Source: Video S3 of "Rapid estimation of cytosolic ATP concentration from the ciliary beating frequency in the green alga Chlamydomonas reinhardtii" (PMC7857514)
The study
The authors ask whether cytosolic ATP concentration in this two-ciliated alga can be read from how fast its cilia beat. For calibration they use "cell models": cells treated with a nonionic detergent (0.1% Igepal CA-630), which leaves them dead but keeps the ciliary axonemes intact. They then supply ATP under different buffer conditions.

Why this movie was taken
It is one of four movies of wild-type cell models in buffer containing 15 mM Mg2+, each with a different ATP concentration (0.2, 0.5, 1.5 or 2.0 mM) and ADP at 1/20 of the ATP. This one has 1.5 mM ATP + 0.075 mM ADP. Single panel, with no labels or clock; no fluorescent marker is mentioned. Bright objects on a black background look like dark-field imaging, but the imaging mode of the movies is not stated. The bright rings and blurred discs are presumably cell bodies in and out of focus. Frame interval and scale are not given.

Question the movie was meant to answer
Do demembranated cell models show motility at this ATP concentration, and if so, what is it like?

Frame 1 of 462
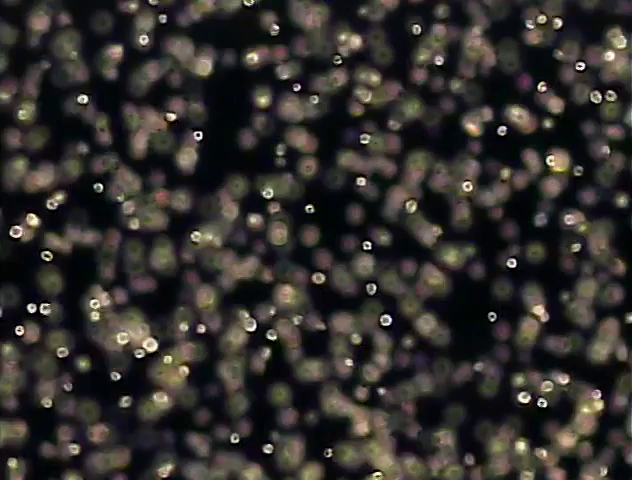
Each of these objects is the dead shell of a *Chlamydomonas* cell, so any swimming here must be powered by ATP in the buffer. In life, the cell's two anterior cilia pull it forward with a breaststroke-like beat. Each cilium is built on an axoneme of nine doublet microtubules around a central pair. Dyneins on the doublets hydrolyse MgATP and slide neighbouring doublets, and structural links and regulatory complexes turn that sliding into bending.

Igepal has permeabilised the membranes, so the cell no longer controls what reaches its dyneins. The experimenter does: 1.5 mM ATP, 0.075 mM ADP and 15 mM Mg2+. ADP is probably included because, in other work, it modulates dynein and can relieve the inhibition caused by high ATP (PMC7606486). The test is whether the axonemes can still coordinate a propulsive beat under these conditions, as reactivated models are known to do in other work.

For now, the frame shows a dense suspension of mostly separate bodies. Those in focus appear as compact, bright-rimmed rings, so the detergent has left the bodies, presumably held by their cell walls, largely intact. Many others are blurred discs lying at other depths. Cilia are not resolved, so beating will have to be inferred from displacement of the bodies, and a single frame cannot tell swimming models from inert ones.

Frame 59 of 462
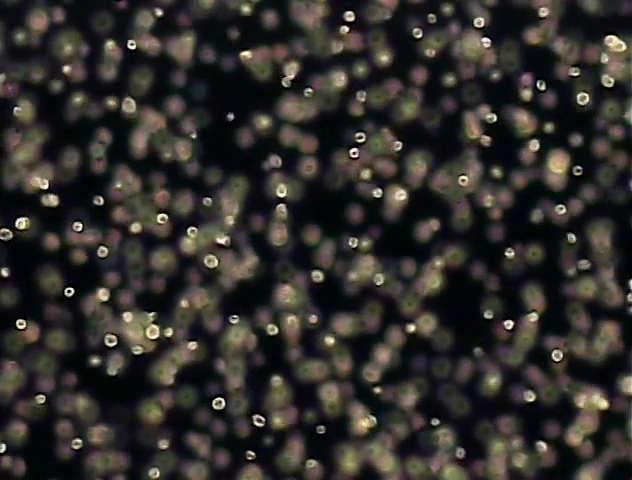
Many of the models are swimming, so 1.5 mM ATP is enough to reactivate their axonemes into a propulsive beat. By frame 59 most of the sharp, ring-like bodies have taken up new positions, and the farthest swimmers have crossed about fifteen body widths. About as many focused models spend their thrust on turning. Some two dozen or more circle repeatedly within one or two body widths, including one near the centre that looks parked if only its start and end are compared. Their two cilia probably push unequally, although unresolved cilia leave a single active cilium possible.

Bulk flow is present but weak: focused shells that do not swim shift together by only about half a body width. One beside the bright cluster in the lower left barely moves while others around it change places. Brownian motion is also an unlikely cause, being slow for bodies of this size.

The blurred discs mostly hold station, so the population is mixed. They are probably models settled on or stuck to a glass surface. Inert ones may have lost cilia in detergent or failed to reactivate, but a stuck model could still be beating.

Individual paths are ambiguous in this crowd, and without a time base neither speed nor beat frequency can be given.

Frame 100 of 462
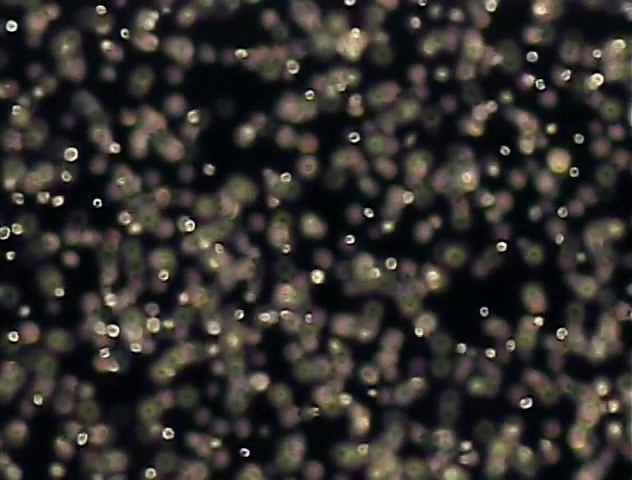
The reactivated axonemes are still producing thrust, and not all of it moves a model across the field. Focused models keep rearranging from frame 59 to 100 with no obvious slowing, so ATP supply does not appear to have become limiting.

Circling models keep circling. One at the edge of the lower-left cluster makes about two and a half loops, and a smaller one a few body lengths to its right makes about one, each about a body width across and staying in focus. Brownian jitter would not be expected to circulate this way. Their thrust is probably unbalanced, as when one of the two cilia is lost or inactive, or the model is tethered while its cilia beat; unresolved cilia leave both open.

Other focused models, including one just below that cluster, barely shift, and most blurred discs hold station, so the population remains mixed.

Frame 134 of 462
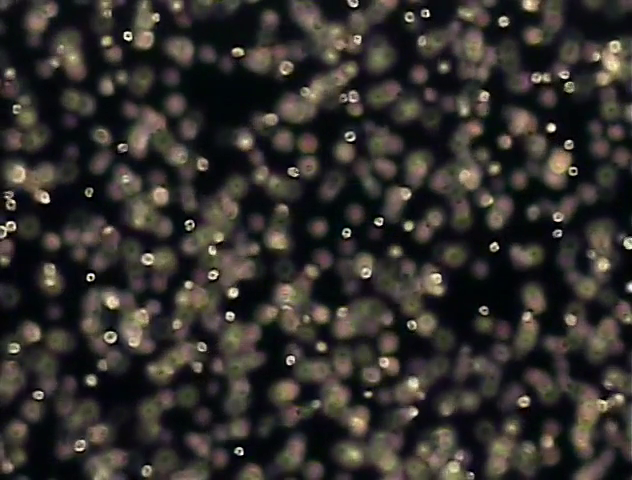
The axonemes are turning sliding into sustained forward swimming in some models and into turning in others. One focused model crosses the left third of the field, advancing about seven body widths along a gently wavy path, its steps lengthening as it goes. Live *Chlamydomonas* swim in helices as the body rolls, so the waviness is probably a helix seen in projection, implying that this shell's two cilia still work as a pair.

A neighbour travels about four or five body widths the opposite way on an arc, then blurs as it leaves the focal plane. A model at the edge of the lower-left cluster completes about two tight loops, turning in the opposite sense to that arc. Differing headings and turning senses argue against a common swirl of fluid; unequal thrust from the two cilia could explain the curvature, though the cilia remain unresolved.

Several other focused models shift half a body width or less, and most blurred discs stay put. Thus motility persists but its pattern still varies among models.

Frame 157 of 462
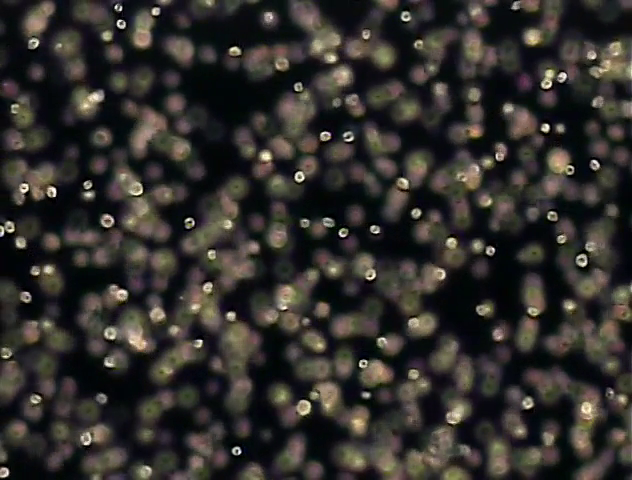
Several models are turning steadily in place, so their axonemes make sustained thrust that never straightens into a path. In the lower right, two focused neighbours a few body lengths apart each trace about one loop, roughly a body width across, and end near where they began, circling in opposite senses. A third, just above them, completes its loop somewhat sooner.

Opposite senses so close together rule out a shared eddy. They could reflect which of the two cilia dominates; in other work, the cilia nearer to and farther from the eyespot respond differently to Ca²⁺. A model viewed from its opposite side would also appear to turn the other way. Each loop probably spans many ciliary beats, so its rate is not the beat frequency.

Focused models nearby barely drift, arguing against stage motion. A model near the right margin appears to follow a wider arc, while elsewhere others keep changing places, with no sign of run-down.

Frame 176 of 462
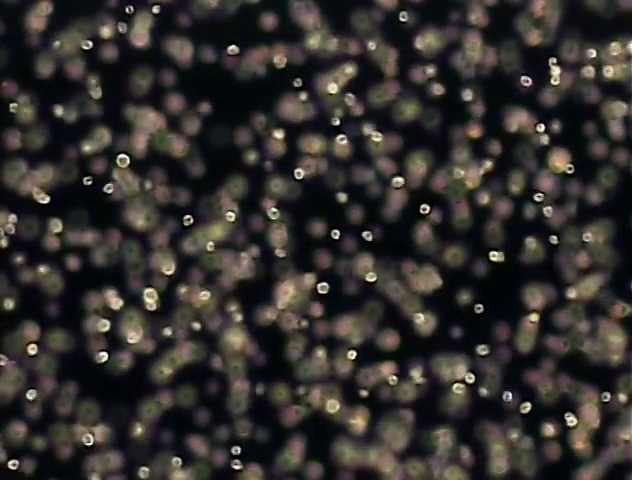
The axonemes keep delivering steady thrust in some models while others close by go nowhere. In the lower right, one focused model swims about five body widths away from the gap between clusters, on a nearly straight, slightly bowed path. Its steps stay similar or lengthen slightly, so this shell shows no sign of running short of ATP. Its track brings it close to a focused model that barely moves.

Higher up, two models advance the same way past a third that drifts only slightly. If fluid were carrying them, the third should have moved too, so their shared heading is probably coincidence. One passes it and then blurs, leaving the focal plane. The other draws level and advances little in the last few frames. With its membranes permeabilised this is unlikely to be an avoidance response; contact, sticking or a turn in depth are possible, and the two may only overlap in projection.

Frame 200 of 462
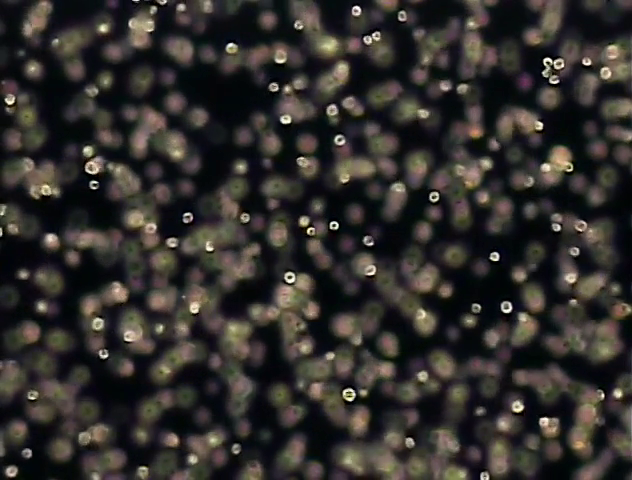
Individual axoneme pairs are changing how much forward motion they produce, but the population as a whole is not slowing. In the right half, one focused model swims about five body widths along a bending path, then shortens its steps and nearly halts a few body widths from a model that has barely moved. Over the same interval, a model at mid-left hardly moves at first, then gathers pace and travels about two body widths the other way, while a focused model not far off stays put. The shared buffer supplies both, so loss of bulk ATP should have slowed them together.

More likely, the beat or the balance between the two cilia varies locally, or the models turn toward or away from the viewing axis. The halted body stays sharp, so any depth change was probably small; sticking is also possible. Near the upper right, a model apparently swims up to a small group and remains with it, perhaps stuck or only overlapping.

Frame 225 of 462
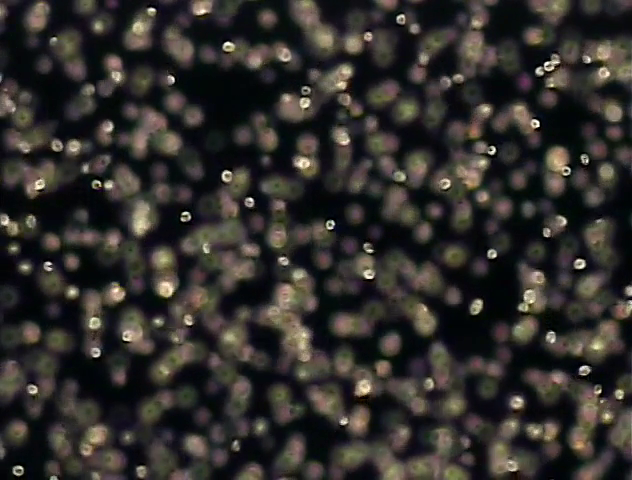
Steady axonemal thrust gives different trajectories according to how it is directed and what the model meets. At mid-left, one focused model swims two to three body widths, then slows sharply while staying in focus. A focused neighbour just below its starting point barely moves throughout, so this is not drift. Its deceleration fits a local change in beating or partial sticking better than loss of shared ATP.

A short distance away, another model curves through most of a loop one to two body widths across, then blurs, leaving focus. Below and beyond it, a third model shifts about half a body width and dims and brightens through two similar cycles, each about 13 frames long. It is probably rotating in place, pinned or with unbalanced cilia; sparse sampling could hide faster turns, so this is not a beat frequency.

The small upper-right group keeps reshuffling without dispersing, so contact among its models probably holds them while some still generate thrust.

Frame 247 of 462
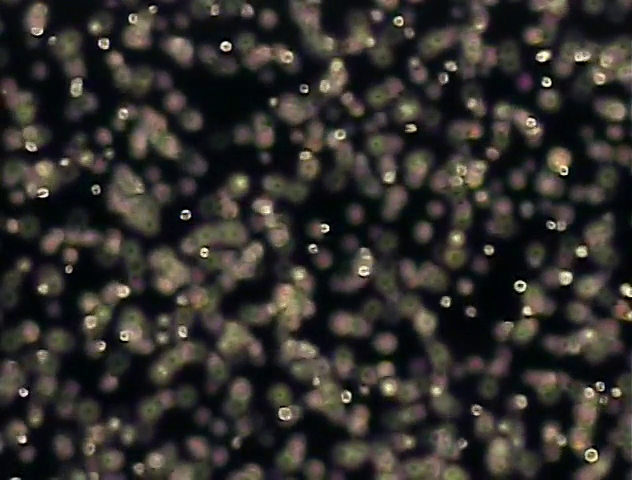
One shell's steady turning carries it past a neighbour that does no visible work, so overlap of two models need not mean that they are joined. To the right of centre, two overlapping models separate to about two and a half body widths. One barely shifts, while the other carries on round an arc it was already following before they overlapped, covering roughly half of a loop about two and a half body widths across. Its steps do not falter as it comes clear, so probably nothing had to be pulled apart. With its neighbour nearly stationary, drift cannot explain the parting. In the small upper-right group, one model is left more than two body widths from the others as they move away. This weakens my earlier suggestion that contact was holding the group together.

Elsewhere, a model below the centre curves through about two and a half body widths in the opposite sense to the departing one, its steps shortening before it turns. Another, left of centre, arcs about three body widths towards a nearly stationary model, then slows. Curved paths of both senses still fit unequal thrust from the two cilia, or a body roll seen in projection. Motility continues with no population-wide slowing, so there is still no sign of ATP depletion.

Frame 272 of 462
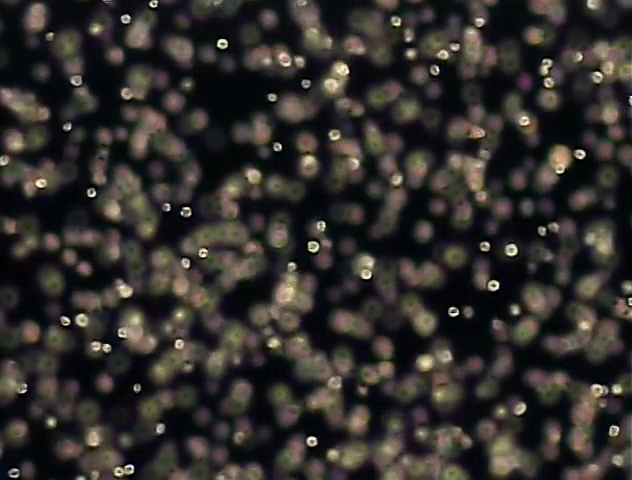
The axonemes still sustain both tight turning and longer travel, sometimes within a few body widths of each other. In the open gap right of centre, one model traces about three-quarters of a loop roughly two body widths across, in even steps. Its neighbour, within about two body widths, scarcely moves, so fluid circulation cannot explain the loop. Its ciliary forces are probably unequal but steady, since a stalling beat would distort the curve.

Lower down, two models pass in opposite directions. One travels about seven body widths and bends one way; the other covers about six and bends the opposite way. Both stay in focus and take slightly shorter steps at the end, while a third pauses and then moves off again.

That third model advances about a body width, stalls for a few frames, then turns back on a new heading. Recovery in unchanged buffer fits a helical path seen in projection, or a shifting balance between the cilia, better than ATP exhaustion.

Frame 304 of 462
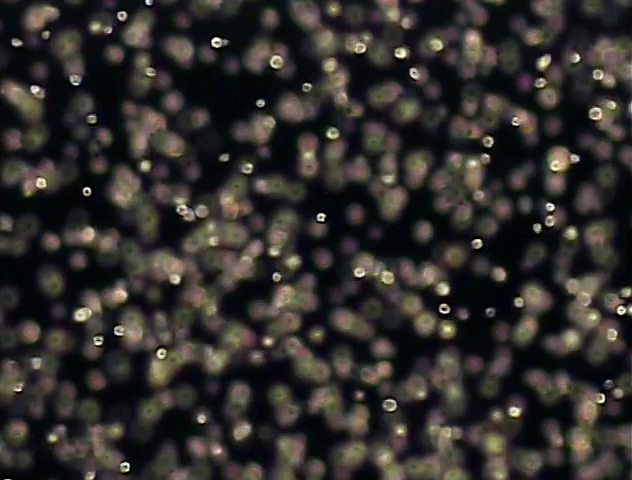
At least one shell's axonemes hold a steady turning beat for a complete circuit. In the open gap right of centre, a model, perhaps the one that looped there earlier, travels slightly more than one full loop about two body widths across. The loop takes roughly 30 frames in nearly equal steps. A faint body right beside it scarcely moves, so the fluid is not swirling. Such regular circling fits a fixed inequality between its two cilia, or only one beating, rather than intermittent failure. It also shows that steady dynein work can yield almost no net travel, so distance swum is a poor guide to beat frequency.

Just above, another model covers about five body widths in even steps before blurring out of focus, while a third follows a wavy path, losing focus as it goes. Two sharp models nearby drift less than a body width. With even stepping in both the looper and the straighter swimmer, nothing points to ATP depletion.

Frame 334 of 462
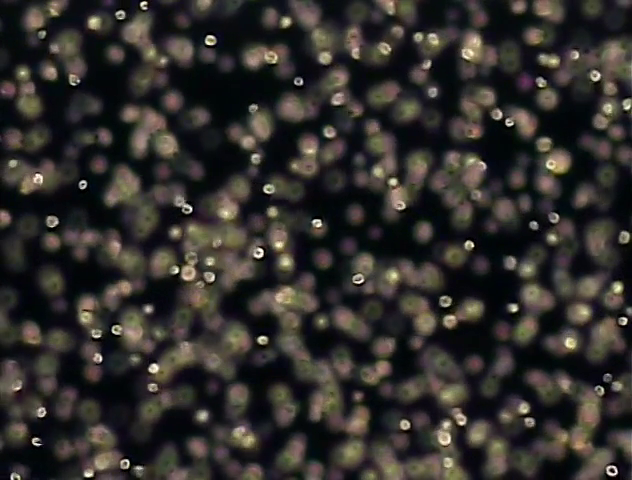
At least one shell's axonemes repeat the same turning programme. The looper right of centre, apparently the one from last time, completes nearly another circuit about two body widths across, again in roughly 30 frames with near-even steps. This repetition strengthens the case for a fixed inequality between its cilia, or a single active cilium. Another model covers about six or seven body widths on a shallow, wavy path, passing just beside the looper without an obvious deflection or change in step length. Lower down, a larger ring travels about seven body widths, curving away from its starting heading.

Passive-looking focused models again shift the same way, by about a quarter of a body width on average and up to about half, while most blurred discs stay fixed. The weak current therefore still carries unattached, non-swimming shells. It is more than ten times slower than the swimmers, two of which advance against it. Motility therefore remains ATP-driven, with no visible run-down.

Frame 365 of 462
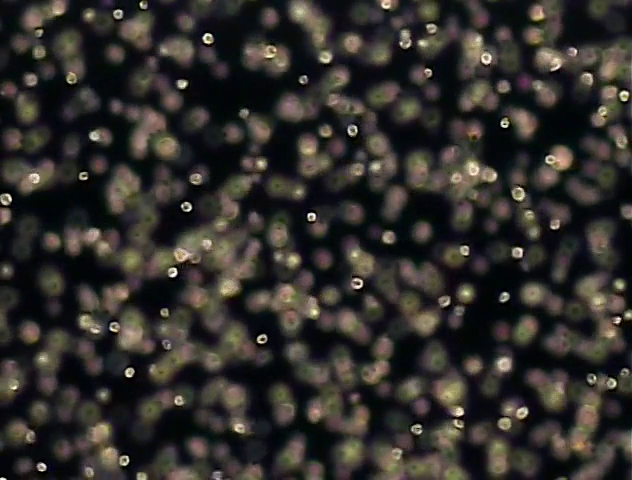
The turning programme in one shell's axonemes has now lasted through another full circuit. Apparently the same looper right of centre closes a loop about two body widths across in roughly 31 frames, with almost equal steps. The loop is not anchored: its centre has moved nearly a body width since the previous circuit, about as far and in much the same direction as a small passive model a few body widths away. A fixed tether is therefore unlikely, and the looper seems to turn freely while the weak current carries it. That favours steady unequal thrust from its cilia, or a single active cilium.

Just above it, a blurred model comes into focus as its steps lengthen, swimming about seven body widths. Lower down, another curves through about six and takes a shorter last step as it blurs. Coupled changes in focus and step length suggest that some apparent accelerations and slowdowns are turns in depth, not changes in dynein output. Another model swims about six body widths past the looper with mostly even steps, so there is still no sign of ATP depletion.

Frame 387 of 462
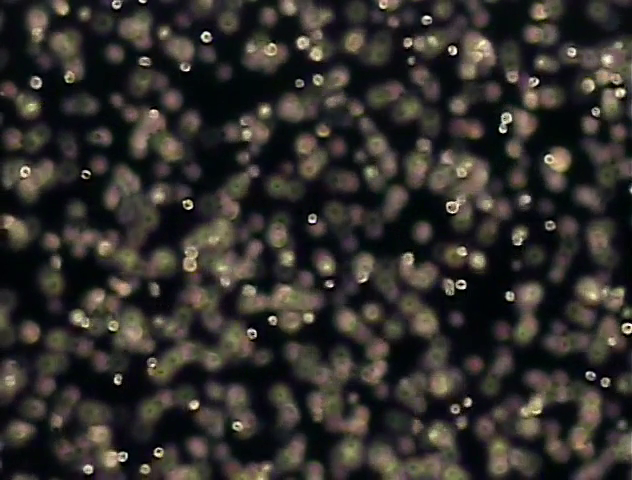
Shared ATP supports continued turning in opposite directions. Apparently the same looper right of centre traces about two-thirds of another circuit in near-even steps, keeping a pace close to its earlier loop of roughly 31 frames. A few body widths away, a slightly blurred model swings through nearly a half-turn in the opposite sense, covering about four to five body widths. Between and around them, two focused models shift only about half a body width or less, so a local eddy cannot drive both arcs. Persistent thrust asymmetry remains the likely cause.

A second model comes into focus from below and curves past within about a body width of the looper, without obviously disturbing its steps. By the end the looper, now blurring, overlaps a small shell, so any contact between them is uncertain, while the second model is already pulling clear. Lower down, one model closes on a barely moving neighbour and the two stay together, through adhesion or just overlap in projection. Nothing suggests run-down.

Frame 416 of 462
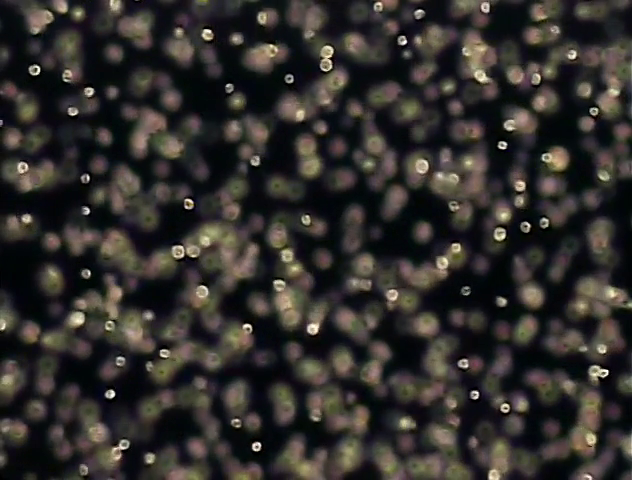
The shells that crossed in the gap right of centre separate, so no firm contact holds them together. The looper comes out of the overlap as a blurred disc and carries on turning the same way, so its axonemes are still working while it leaves the focal plane; its change of depth is another reason to doubt a tether. The sharp model that curves away for about four body widths and then blurs is the one that swam in from below, so a second shell can turn with much the same pace and radius. The small shell circles within about a body width, once in about 19 frames.

Just above, two larger models swim with differently directed thrust. One starts slowly, takes longer steps and arcs about four body widths; the other follows a winding path of similar length past a nearly stationary model. That model again argues against flow. The winding path fits body roll or a shifting balance between the cilia.

Lower down, a model advances about four to five body widths with steps that do not shorten, and another swims up to a nearly stationary shell, where they touch or overlap. Dynein-driven motility therefore shows no general run-down.

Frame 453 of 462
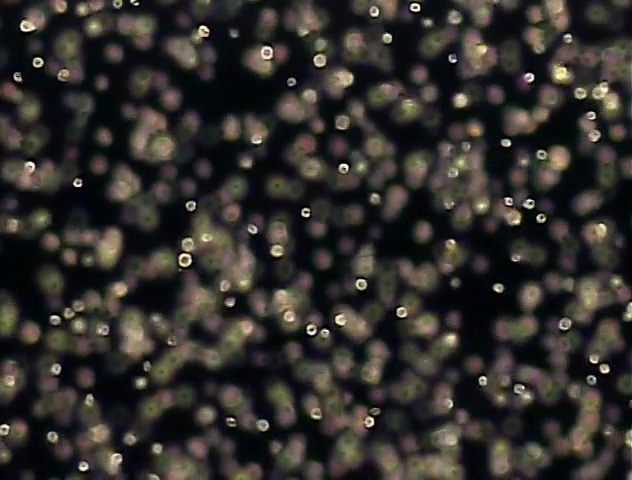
The reactivated axonemes are still driving directed swimming near the end of the movie, so 1.5 mM ATP with 0.075 mM ADP has supported motility throughout, with no visible run-down. On the right, one small model travels roughly ten body widths along a smooth, gently bending path in near-even steps, while a focused shell nearby creeps only about one. That slow creep fits the weak current seen earlier, but the swimmer is several times faster. A larger model winds the opposite way, against the creep, then blurs without shortening its steps much, so it is probably turning in depth rather than failing.

This larger model passes within about a body width of the small circling one, which is not swept along and keeps wandering in tight turns on the spot. Above them, another curves through roughly three-quarters of a loop about two body widths across. Circling models elsewhere still take as many frames per turn as they did early on, so the steadiness extends beyond the swimmers. Coordinated, unbalanced and apparently absent thrust therefore coexist in the same buffer, pointing to differences between individual shells, such as ciliary loss, damage or attachment, rather than to ATP supply.

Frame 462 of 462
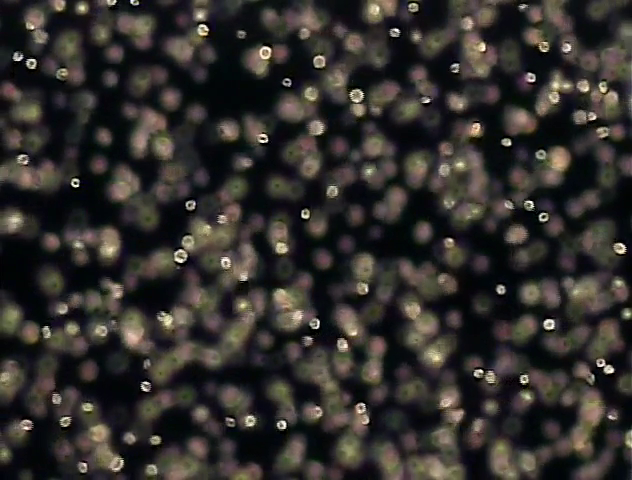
The reactivated axonemes are still propelling shells in the last frames. On the right, one model comes into focus as it covers a little over two body widths in fairly even steps, and a larger one below it glides just over one, while a focused shell near them hardly moves. Lower down, two overlapping models part: one swims about three body widths up beside a nearly stationary shell, while its partner shifts less than one the other way. A fourth model shortens its steps as it blurs, which fits a turn in depth better than failing dyneins. The serrated outlines now visible are a video interlacing effect, not cilia.

Models at 1.5 mM ATP with 0.075 mM ADP are therefore motile to the end, but not uniformly: some swim, some circle and others stay put, probably because of ciliary damage, loss or sticking. Without an ATP-free control here, dependence on ATP rests on other work. Beat frequency, the quantity needed for calibration, cannot be read from these paths.

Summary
Each model is a dead, permeabilised *Chlamydomonas* shell, so membrane control and metabolism no longer regulate its cilia. Axonemal dyneins hydrolyse MgATP from the buffer and slide neighbouring doublets; structural links convert that sliding into bending. When the two cilia push in balance, the shell swims.

By frame 59 many focused models had changed places, the farthest by about fifteen body widths, while roughly as many circled and some neighbours stayed put. The same three classes, forward swimmers, models turning in place with either sense, and nearly stationary bodies, persisted to the end. One model followed a gently wavy path for about seven body widths by frame 134, probably a helix in projection. Between roughly frames 200 and 387, apparently one model repeated loops a little over two body widths across, each taking about 30 frames, before blurring out of focus. A weak current carried unattached passive shells throughout, but swimmers were more than ten times faster and some advanced against it. Straight swimmers covered about a fifth of a body width per frame at the start and at the end, and long-lived circlers kept almost the same number of frames per turn, so there was no measurable population-wide run-down. Without a time base, these stages cannot be given in seconds.

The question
Yes: cell models at 1.5 mM ATP with 0.075 mM ADP are motile, and the motility is mixed. Some swim forward on straight, wavy or curved paths, some circle, and others barely move. Frames 1–59 establish displacement and circling, 134 and 453 show sustained travel, 157 and 304–365 show circling, and 462 shows motility persisting.

The movie answers whether motility occurs clearly, but its quality only partly. Cilia are unresolved, the motile fraction depends on which depth is in focus, and absolute speed and beat frequency cannot be obtained. This movie alone does not show that ATP is required, since it has no ATP-free control; in other work, demembranated models were immotile until ATP was added (PMC12053360). In the companion movies at 0.2 and 0.5 mM ATP, straight runs cover only about a third as much distance per frame. If scale and frame rate match, that fits faster swimming at higher ATP.

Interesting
First, models sharing one buffer behave very differently. This probably reflects ciliary loss, damage or sticking; I am confident of the variation, less so of its cause. Counting cilia at high magnification on tracked models, with non-stick chambers, would test it.

Second, many models circle at a steady pace for many turns, some for more than twenty, in both senses. Their loop centres move, mostly the same way as passive shells, so fixed tethers are unlikely and steady unequal thrust, or a single working cilium, is the better explanation. In other work, demembranated models of a one-ciliated mutant rotate mostly one way but with a minority the other way (PMC12053360), so mixed senses alone do not say which cilium is active. High-speed imaging of circling models beside deliberately uniciliated ones, and varying buffered Ca²⁺, would separate these explanations.

Third, some models slowed or paused, and one moved off again on a new heading (frames 200–272). This could mean intermittent beating or changing coordination without a living cell's control. My confidence is low, because turns in depth and transient sticking can look alike. Three-dimensional tracking with simultaneous ciliary waveform recording would show whether the beat itself changes.

